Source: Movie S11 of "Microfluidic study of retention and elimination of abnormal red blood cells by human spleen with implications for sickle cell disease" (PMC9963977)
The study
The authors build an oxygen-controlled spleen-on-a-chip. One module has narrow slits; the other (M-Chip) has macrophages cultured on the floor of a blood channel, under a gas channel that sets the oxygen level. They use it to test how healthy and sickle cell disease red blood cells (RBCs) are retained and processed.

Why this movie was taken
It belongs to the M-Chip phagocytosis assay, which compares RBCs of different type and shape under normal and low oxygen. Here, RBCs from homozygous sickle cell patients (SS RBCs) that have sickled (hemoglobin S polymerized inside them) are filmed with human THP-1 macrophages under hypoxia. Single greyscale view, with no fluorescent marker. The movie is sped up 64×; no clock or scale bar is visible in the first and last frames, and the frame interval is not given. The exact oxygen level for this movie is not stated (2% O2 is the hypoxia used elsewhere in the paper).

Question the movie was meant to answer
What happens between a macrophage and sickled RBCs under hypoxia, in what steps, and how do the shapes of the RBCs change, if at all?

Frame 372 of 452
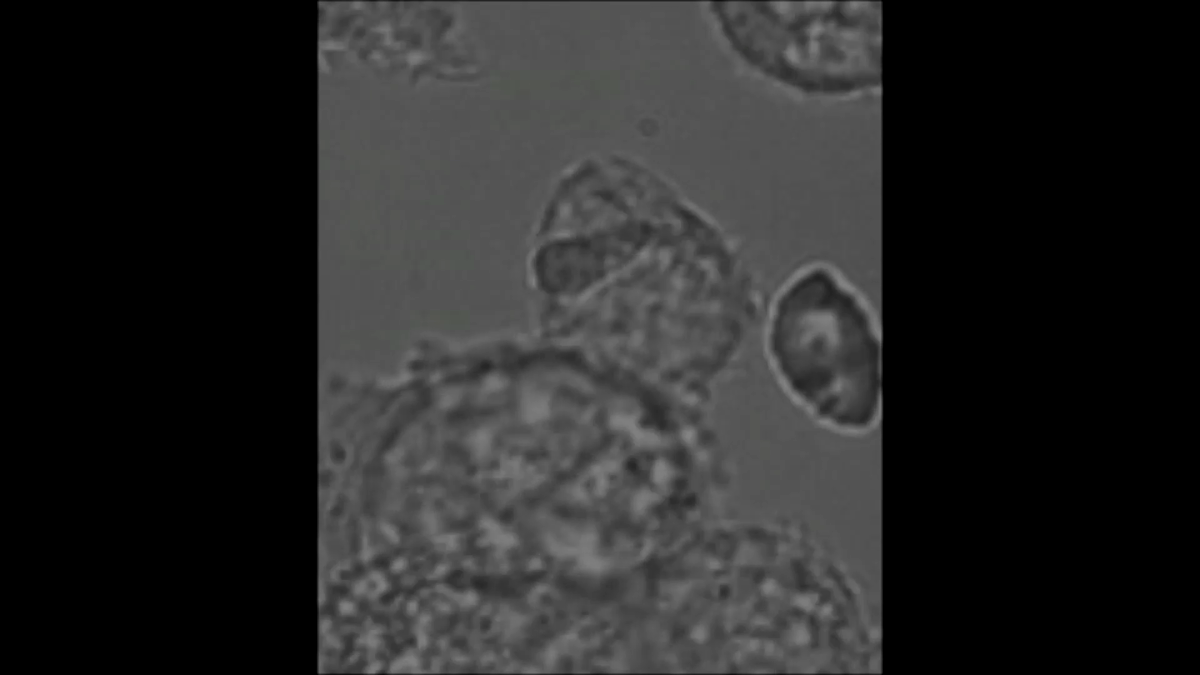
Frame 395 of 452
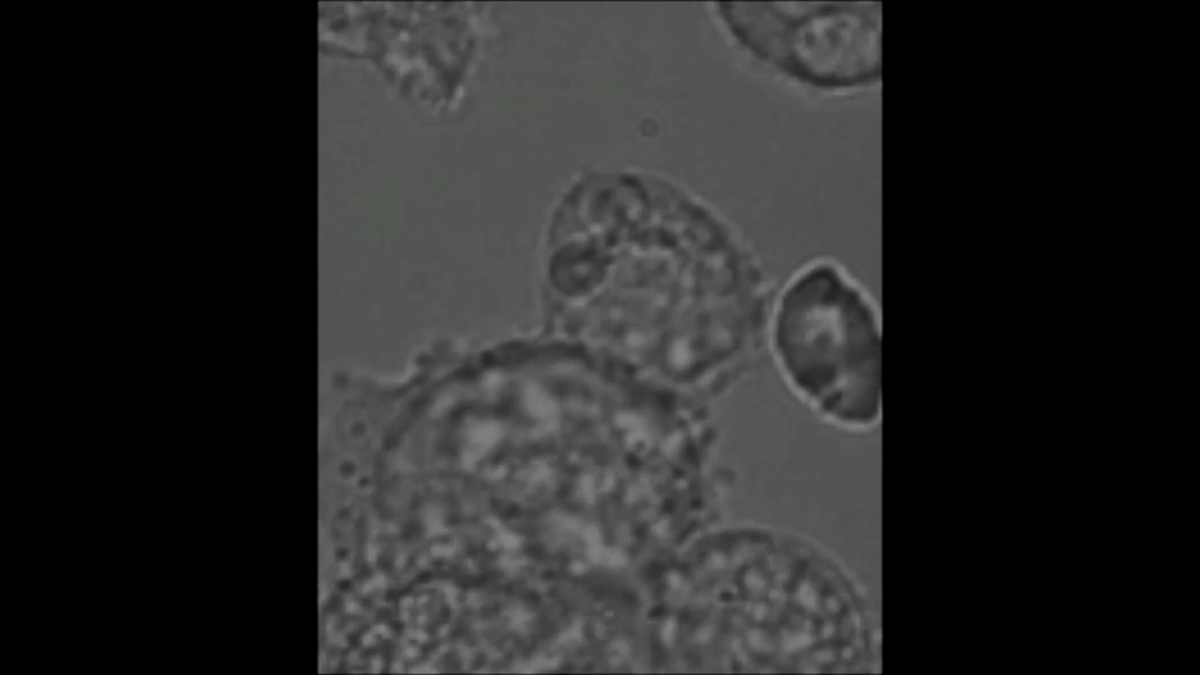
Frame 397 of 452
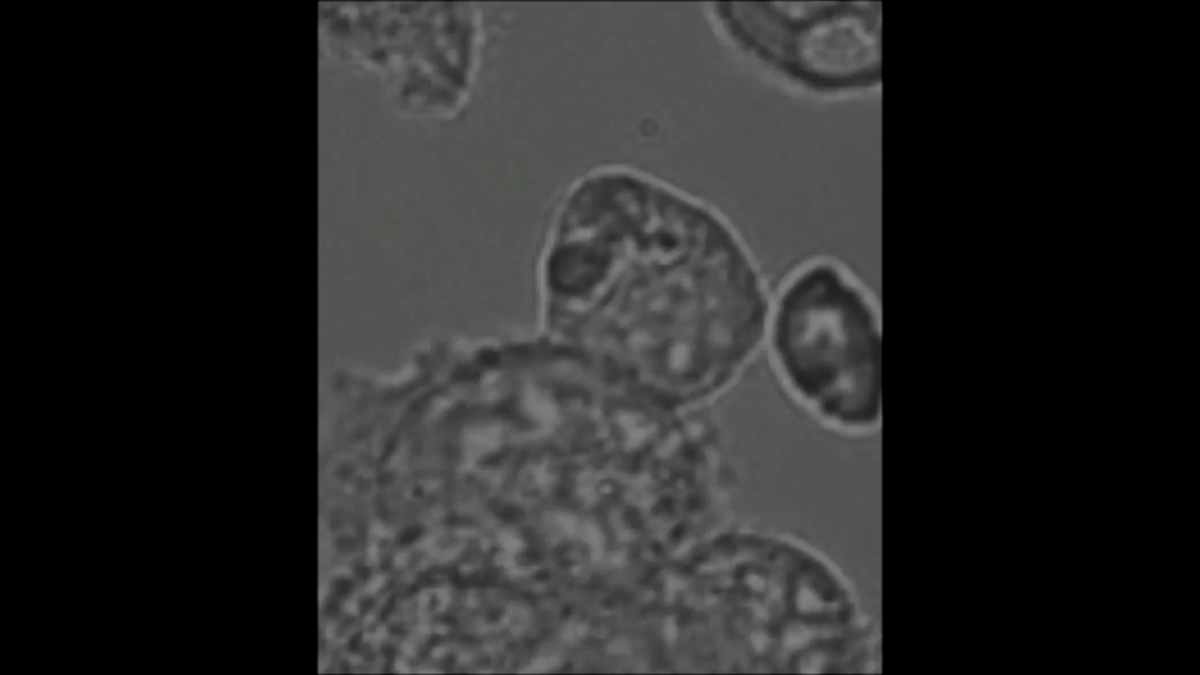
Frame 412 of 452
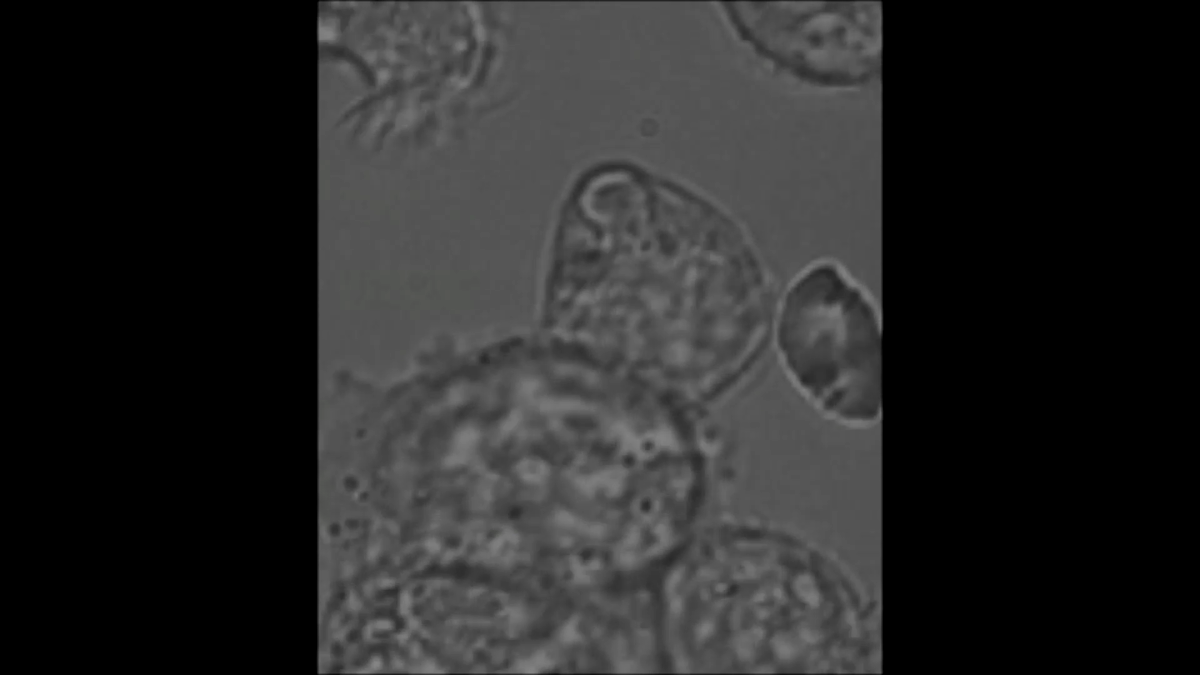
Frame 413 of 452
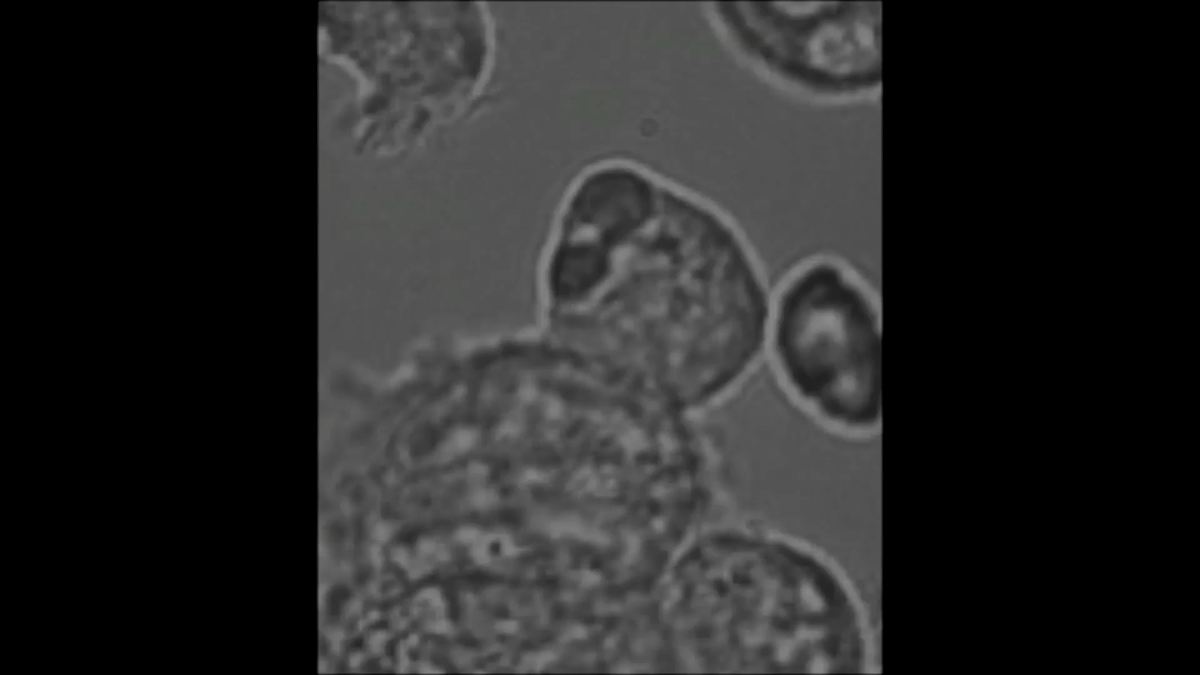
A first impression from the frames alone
Dense RBC material appears to move into a cap that earlier contained only pale macrophage cytoplasm. Seen: the knob above the RBC is pale and granular, with no dense content, from 264 to about 361. By 386-399 a dark arc, branch and ring reach into it, and at 413 a smooth dense body fills it, larger than the piece left at the original seat. Inference: most of the RBC may have been squeezed through a narrow waist into the cap, which would need a deformable, flowing cell rather than a rigid polymer-filled one. The knob may then be a receiving compartment and not just a stalled cup lip. Alternatives: the RBC rotated upward, or the material lay at another depth all along.

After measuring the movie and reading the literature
Swallowed sickle cell splits, partly into the cap
In one filmed event, a sickled red blood cell being swallowed by a macrophage in low oxygen thins and appears to split into rounded pieces, the largest lying in a cap of the macrophage that earlier looked empty.

The tests that would prove transfer, a 3D stack and a membrane label, cannot be run on this movie, and the one quantitative test possible here is mixed.

What is seen is sound. In this one event the knob above the sickled red cell is pale from about frame 264 to 361, and by the end it holds a smooth dense body larger than the piece left at the seat. The abrupt frame that caught the eye, 413, is a refocusing step, as is 396. But the change began earlier: cap darkness rose from 2.8 to 12.0 grey levels between 345-361 and 384-395 while contrast of a static neighbour stayed near 18-19, and was 25.0 at the end at similar focus. Single frames show the crescent thinning into a tongue, a branch rising at its waist, an arc and ring in the cap, and a neck joining cap and seat at 413-414.

The balance of material is less clean. Dark area was 6180 px² in one piece at 361 and 6828 in three pieces at 451, but only 5136 at 391. The seat shrank before the cap gained much, and its mean darkness relative to cytoplasm fell little, from 11.5 to 9-10. Thinning, tilting out of focus and compaction could all contribute.

My best reading, at about 65%, is that one red cell was redistributed and beaded into pieces while the cup closed. Tilting or depth is the main rival. That the contents were fluid, that actomyosin squeezed them, and that the cap is a compartment are all untested; a cup lip closing over the cell serves as well.

In kind this is ordinary. In S8 (normoxia) an irreversibly sickled cell passes through a waist, the outer body shrinking as the inner one grows. In S15 a swallowed sickle cell grows lobes after reoxygenation. That is 2 of 5 other movies; sampled frames of S9, S10 and S13 do not show it, so among sickled cells under hypoxia it is 1 of 2. Published work shows red cells squeezed into hourglasses and pinched by closing cups.

The paper prints this cell in Fig 4C, with both final bodies visible, and cites S11 as type I, fused as vesicles. The passages read do not describe the splitting, and tie fragmentation to reoxygenation. What is left as new is narrow: one sickled cell that appears to come apart during uptake under stated hypoxia, beside a red cell that keeps its shape, with local oxygen and polymer state unknown.

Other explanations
1. Part of the RBC tilted or rotated into the focal plane, or lay at another depth: about 22%. For: one plane, strong focus dependence, area sum not conserved midway, seat darkness little changed. Against: cap pale at similar focus before 361, and the end pieces are rounded and separate.
2. Pure refocusing artefact: under 5%. It explains the jumps at 396 and 413; it does not explain the rise before 396 or bodies at ordinary focus in 431-452.
3. Cap body of separate origin (vacuole, other RBC): about 8%. For: ring look at 395-412. Against: no other RBC seen arriving there in the frames viewed; neck at 413-414.
4. Rival on cause: local unsickling or reoxygenation. Not excluded. One adjacent RBC (1 of 1 checked) kept its form, correlation 0.94-0.99 with frame 440, but its polymer state is unknown, so it is only weak evidence of constant oxygen.

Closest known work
Nearest: PMC7948798 (passages opened): human RBCs squeezed through a narrow orifice into hourglasses during sinking phagocytosis, and RBC tips pinched off during cup closure. Same squeezing and pinching; no sickled cells or hypoxia in the passages read. Left as new: a possible splitting of one visibly sickled RBC during uptake under stated hypoxia.
PMC9963977 (source, passages and figures opened): S8/Fig 4B and S15/Fig 5D show dumbbells or lobes, under normoxia or after reoxygenation.
PMC8191298 (opened): commentary, same hourglass description.
PMC8585483 (passages opened): actin teeth and myosin-II rings constrict soft gel particles into dumbbells; cites Swanson 1999 (not opened) for RBCs squeezed into multilobed shapes.
PMC12716991 (passages opened): low target tension favours trogocytosis; a different process.
PMC10752522, PMC13696960: abstracts' openings only.

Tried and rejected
Pure focus artefact: rejected for the rise before 396. A fixed cap region before 345 straddles the RBC border because the cap was taller; replaced by a shifted one. Kymograph from seat to cap: not decisive, the waist is dark throughout 345-395. Seat darkness in a fixed region: did not show a clear loss relative to cytoplasm. S11 segmentation at 398 merged with the cell edge and was unusable; S8 segmentation merged the bodies in several frames (265-295, 340-355, 385, 445), so only frames with separate blobs were used. The idea that S11 contradicts the paper: rejected, since the paper classes S11 as type I.

